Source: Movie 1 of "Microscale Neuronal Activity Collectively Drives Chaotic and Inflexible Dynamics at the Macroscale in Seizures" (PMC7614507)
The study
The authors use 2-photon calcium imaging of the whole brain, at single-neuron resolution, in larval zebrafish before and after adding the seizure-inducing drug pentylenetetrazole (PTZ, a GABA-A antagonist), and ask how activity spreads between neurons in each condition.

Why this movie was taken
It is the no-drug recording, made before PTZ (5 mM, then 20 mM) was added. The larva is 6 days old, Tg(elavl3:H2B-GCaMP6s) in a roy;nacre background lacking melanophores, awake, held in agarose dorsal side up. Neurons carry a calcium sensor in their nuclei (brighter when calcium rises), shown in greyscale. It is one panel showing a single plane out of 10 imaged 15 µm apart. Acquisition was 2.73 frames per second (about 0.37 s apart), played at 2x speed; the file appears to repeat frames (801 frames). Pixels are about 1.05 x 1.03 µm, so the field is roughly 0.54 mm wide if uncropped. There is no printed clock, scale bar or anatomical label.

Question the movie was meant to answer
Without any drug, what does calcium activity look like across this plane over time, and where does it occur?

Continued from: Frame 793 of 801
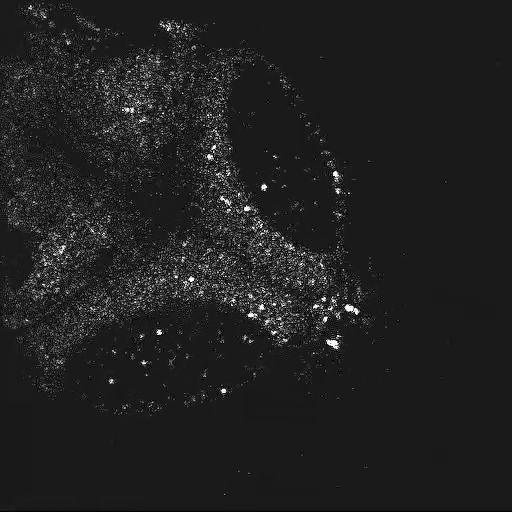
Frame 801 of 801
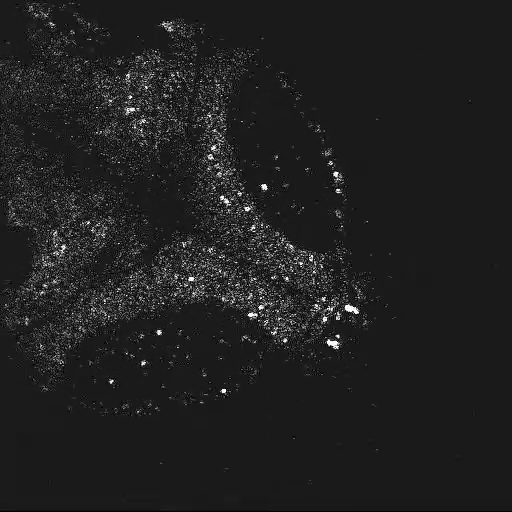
The recording ends without another broad assembly. Over these last 1.5 s or so, several nuclei around the persistent cerebellar pair brighten again, rising over successive sampled moments rather than in one jump. Borders and persistent nuclei stay in place, so this is probably renewed firing. Some of the brightest are not the cells that led the recent bilateral burst, and the other side does not rise as a group, so it looks like local, independent activity. A slight rise in the middle layer of the tectum opposite the bright outer edge is too weak to call an assembly.

The caudal tectal string, strong neuropil nuclei and rostral cluster hold, so they still look like cells with sustained calcium or strong sensor expression. Across this drug-free plane, firing is mostly scattered, punctuated by tectal assemblies that share partly overlapping cells, once spreading across the midline, and by bilateral cerebellar bursts, all ending within seconds. Intact GABAergic inhibition probably helps confine them, but this movie alone cannot test that.

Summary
Tectal and cerebellar neurons fire mostly singly and sparsely, with intermittent group bursts that stop within seconds. Spikes admit calcium, and nuclear GCaMP6s reports it slowly; bursts decay with time constants of about 1.3 to 2.2 s here, so real firing is probably briefer. At about 25 s the rostral layer of one tectum (with the bright outer edge) rises modestly, and from about 26 s the middle layer of the other fires as the first strong assembly. That second tectum's rostral layer fires near 44, 50 and 93 s, and weakly near 70 s. The first tectum's rostral layer bursts at about 57, 67, 100 and 121 s, and a more caudal group there at about 135 s. The 121 s burst spreads within about 2 s across the midline into the opposite tectum, with some hindbrain cells. Both sides of the probable cerebellum rise together near 21, 85, 110 and 142 s. Shared input or recurrent excitation could ignite these groups; inhibition, adaptation or loss of drive could end them.

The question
Without drug, activity is sparse, mostly asynchronous single-neuron firing, punctuated by brief assemblies in the tectal periventricular layers and by bilateral bursts in the probable cerebellum and hindbrain. Tectal assemblies appear around frames 139-161, 241-249, 273-281, 311-321, 363-375, 507-513, 547-557, 659-690 and 735-747; cerebellar ones around 115-123, 463-469, 601-609 and 773-789. Most tectal bursts stay mainly on one side, but the one at 659-690 becomes bilateral and the one at 311-321 has a weak partner across the midline. Tissue borders stay within about a micrometre throughout, so these are not movement effects. No plane-wide activity is seen: at most about 14% of nuclei are clearly above baseline at once, against about 36% and 55% by the same measure in the paper's 5 mM and 20 mM PTZ movies.

The movie answers the descriptive question well for this plane, but only partly how activity spreads. Sampling is slow, the nuclear sensor blurs order, and nine other planes are not shown. It cannot test whether GABAergic inhibition causes the confinement.

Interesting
First, one rostral tectal group recurs at about 25, 57 and 67 s with mostly the same cells, partly at 100 and 121 s, while the 135 s burst uses largely different ones. A neuropil neuron rises with it at 25, 57, 67 and 122 s but hardly at 100 s. Confidence is fairly high for recurrence, lower for a fixed membership. Longer registered recordings, then silencing of frequent members, would test it.

Second, the 121 s burst advances from the rostral pole of one tectum toward the midline and into the middle of the other, about 0.7 s later by typical half-rise, and re-engages many cells of the first assembly. A similar order, first tectum then second, occurs around 25-27 s and weakly at 57 s. Activity may pass between tecta or follow staggered common input. Confidence in the order is moderate, in the cause low. Faster volumetric imaging and cutting the commissure would help.

Third, about the same cerebellar cells fire on both sides four times, without a tectal burst at the same moment. A motor or arousal drive is plausible. Confidence is high for the recurrence, low for its meaning. Simultaneous tail or fictive-motor recording would test it.

